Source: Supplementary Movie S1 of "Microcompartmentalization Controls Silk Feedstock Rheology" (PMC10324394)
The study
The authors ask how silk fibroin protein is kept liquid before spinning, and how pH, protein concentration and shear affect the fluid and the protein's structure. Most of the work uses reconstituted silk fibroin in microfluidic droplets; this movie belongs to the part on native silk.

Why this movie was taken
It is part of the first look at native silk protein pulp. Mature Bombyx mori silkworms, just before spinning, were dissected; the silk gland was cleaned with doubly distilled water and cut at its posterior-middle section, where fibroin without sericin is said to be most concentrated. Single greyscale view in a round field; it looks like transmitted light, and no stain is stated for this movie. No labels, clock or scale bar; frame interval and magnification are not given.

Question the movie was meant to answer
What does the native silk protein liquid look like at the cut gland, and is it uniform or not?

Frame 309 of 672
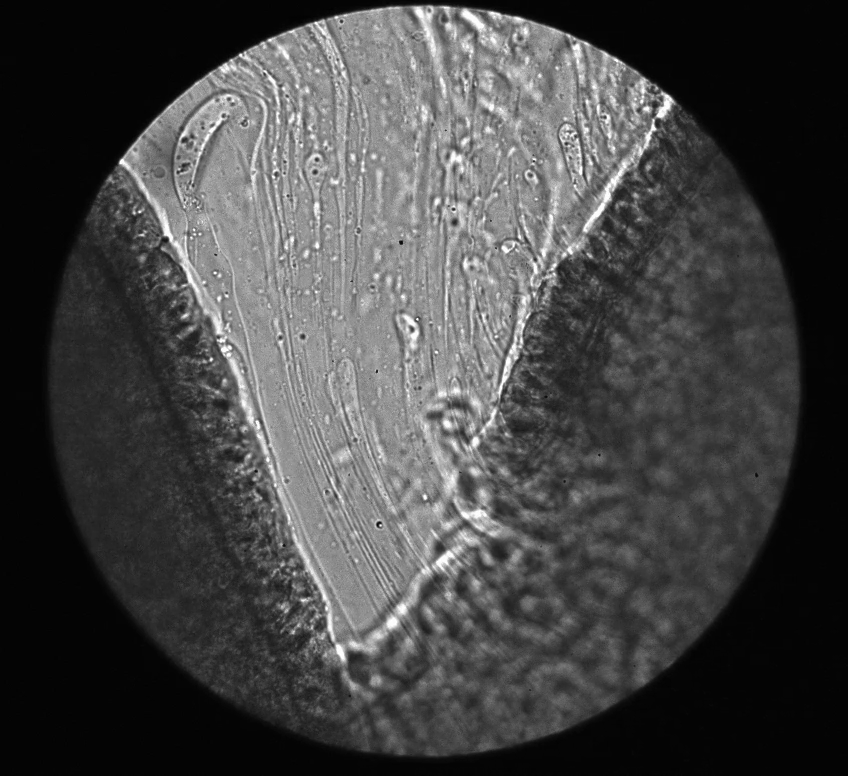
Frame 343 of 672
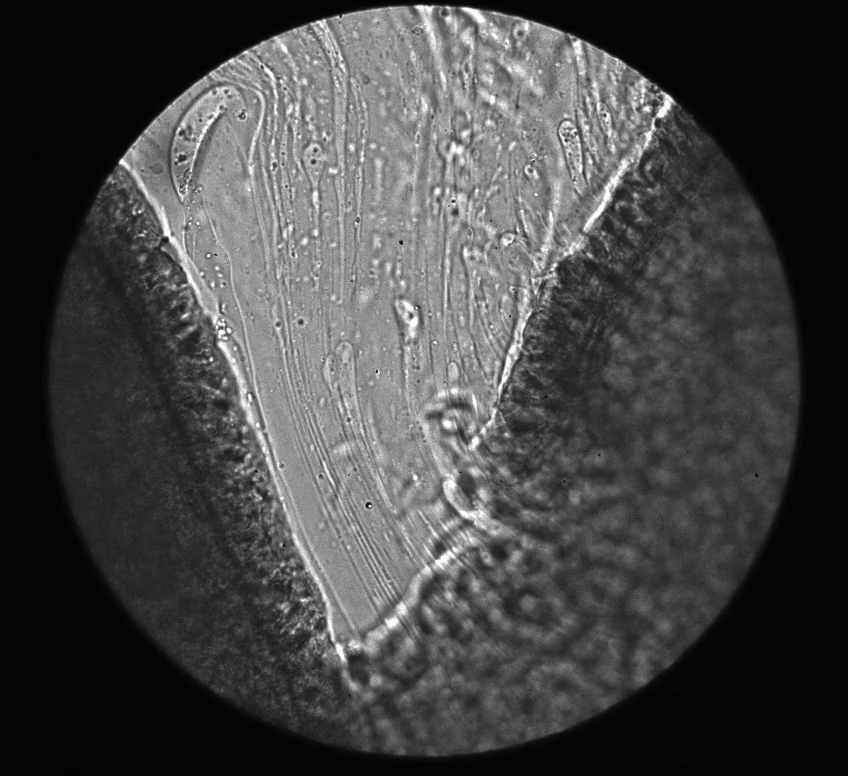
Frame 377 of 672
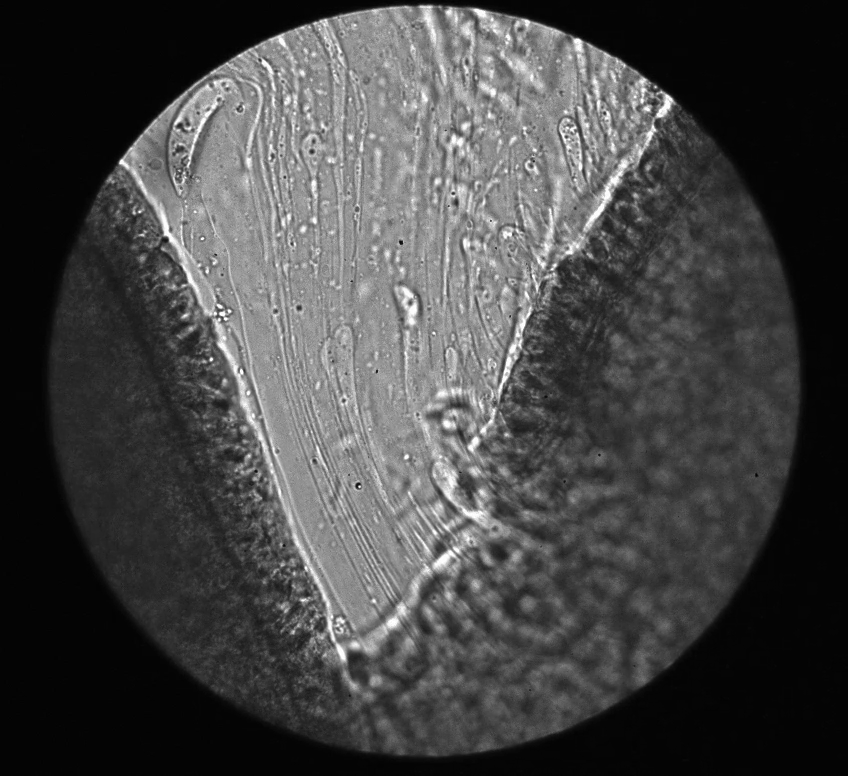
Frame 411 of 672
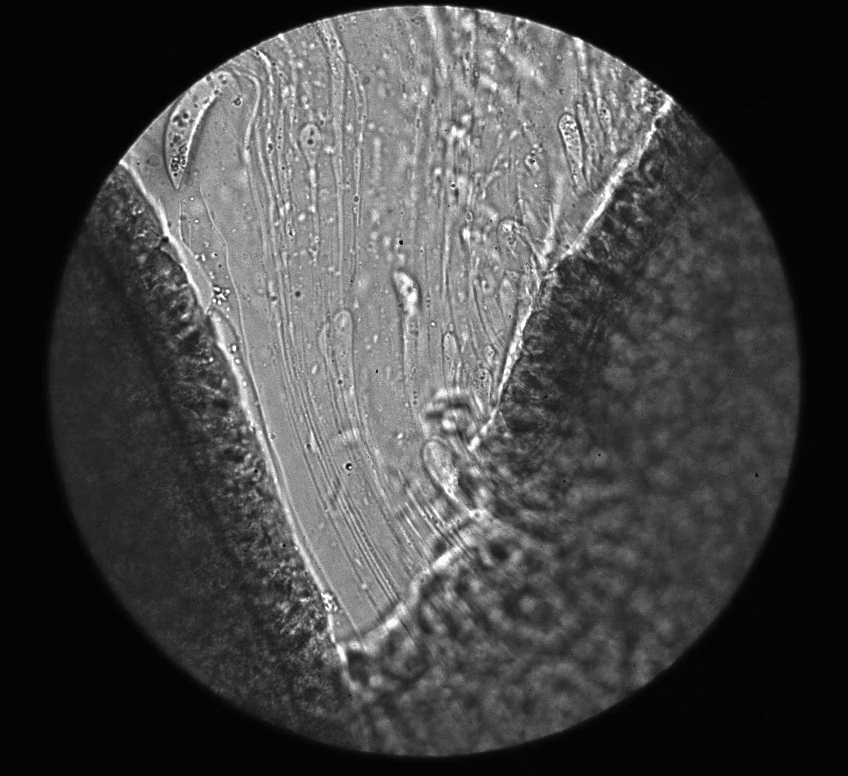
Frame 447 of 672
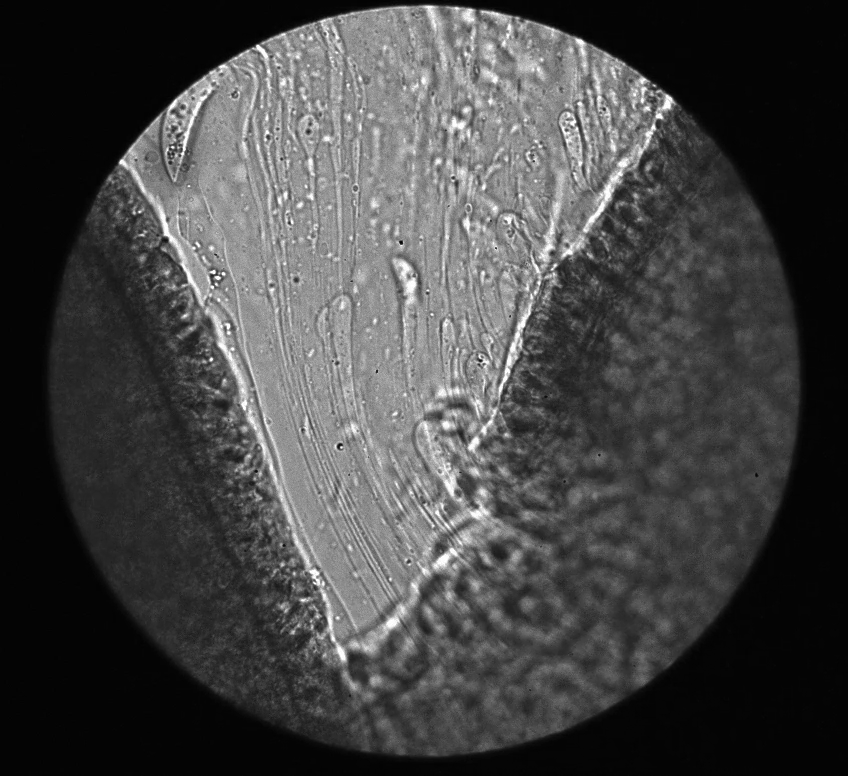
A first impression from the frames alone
A slow wall film bulges into a series of structures: a clear body, an arched front behind it, then a small necked loop. Seen: a clear layer thickens against the tissue. A second arched region abuts it by 521, and a narrow-necked loop appears farther back from about 521-537. All lag the stream beside them and keep sharp edges. Inference: these may be one process, an interfacial wave, peeling or roll-up of a thin wall film sheared by a faster layer, rather than three unrelated bodies. Two-layer viscous flows are known to become wavy at the interface. In the gland, such a film could be a sericin-like coat, watery exudate, or material shed by the wall cells. Successive structures on one wall suggest a repeating instability, though three are too few to prove periodicity.

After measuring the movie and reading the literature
Silk bodies slide along a fast wall stream
In fluid leaving one cut silkworm silk gland, two of the three structures said to grow from a slow wall film were already formed long before, while most grains seen along that wall outran the fluid beside it.

First, the limits. This is one gland, one usable wall, one focal plane and no clock. What the wall fluid is, and whether fast granules share a depth with the slow boundary beside them, could not be tested. The opposite wall shows no fast lane.

The reader saw a clear layer thickening along the long left wall, an arched front behind it and a necked loop, and proposed a slow wall film sheared into waves by faster fluid.

All three structures are there. The clear body thickens at one place from about 10 to 22 px. The other two have a longer history than the still frames showed. With static tissue subtracted, the arched front is already rounded and partly across the tissue edge at frames 61-161. The loop is a round-tipped finger over the tissue by about frame 211-241, and later travels at a steady 0.40 px per frame with nearly unchanged shape. That equals the fluid next to it and is slightly below the wider stream. The arched front keeps pace at first but does fall behind late. Granules cross its outline, as overlapping depths would give. So two of three meet the reader's own refutation test. The clear lens may be real local thickening or a body rising into focus; I cannot tell. The second native movie has similar bodies in open fluid, and the paper describes elongated phases in this view. I infer carried compartments rather than a wave series.

The slow-film idea runs against the granules. In the narrow half of the wedge, 86 tracks at the wall have median 0.80 px per frame, against 0.44 just outside and 0.53 farther out. Fifty-seven of 86 beat the 95th percentile of the wider stream, and most do in each third of the movie. About 25 of 86 are slow, so two populations overlap there. A second method gives the same lane; static tissue reads zero and shuffled frames give no tracks.

A runny layer beside stiffer silk would explain this. Uneven outflow, rinse water at the cut, or granules at another depth would too. A lubricating layer of water or sericin has been proposed for the spinning duct, from modelling and extrusion tests. In the open papers searched I found no image of one in a cut gland. Tracers with depth sectioning, sericin staining and a cut made under oil, in several glands, would decide.

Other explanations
1. Wave, peeling or roll-up of a slow film (the reader's): about 8%. For: lens growth, undulating boundary. Against: most near-wall granules are fast, not slow; B and the loop pre-exist; three unlike shapes give no period. It stays open for the lens alone.
2. Passive undulation of the outer boundary as a side process: about 50%. Crests at s=150, 110, 80 (f~170, 280, 400) move at ~0.25-0.36, near material speed, read by eye.
3. Wall cells shedding the bodies: about 5%. Tissue is static and the bodies arrive from the constriction side.
4. Focus illusion with no bodies: about 3%. Outlines move coherently over 60-180 px.
5. For the lane: fast granules lie at another depth from the slow boundary: about 35%. The mixed speeds (about 25 of 86 slow) and granules seen over tissue support it.
6. For the lane: uneven outflow through the tilted constriction, or rinse water along one side: about 30%, overlapping with 5. Absence at the right wall fits this, though that wall lies beyond the tissue tip in sheltered flow.

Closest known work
Nearest for the lane: PMC5605702 (passages opened). It proposes water or sericin at the duct wall lubricating plug-like silk flow, and notes little evidence for sericin doing so. Same: mobile wall layer beside viscous silk. Differs: models and extrusion tests for the spinning duct. Left as new: measured near-wall granule speeds in one cut posterior-middle gland.
Nearest for the bodies: PMC10324394 (source, passages opened): same movie, elongated compartments under shear. Left as new: only their arrival history.
PMC10880417 (passages opened): repeats that less viscous sericin may lubricate; posterior middle gland is mostly fibroin; cut glands drain freely. No wall-flow imaging in passages read.
PMC7114979 and PMC8629957 (listing only): layered-flow analogues, not silk.

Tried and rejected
Rejected: one instability for all three (2 of 3 pre-exist); slow film in the lane; stage drift; repeated frames. A lane on both walls was tested and failed: right wall shows none. Template tracking of B backward from f521 gave weak matches near f401-421, so it was redone on median-subtracted frames. Speeds in um/s not attempted. A check was over-gained and useless. Seven literature searches on silk flow, gland layers and layered-flow instability returned no such sequence among listings.

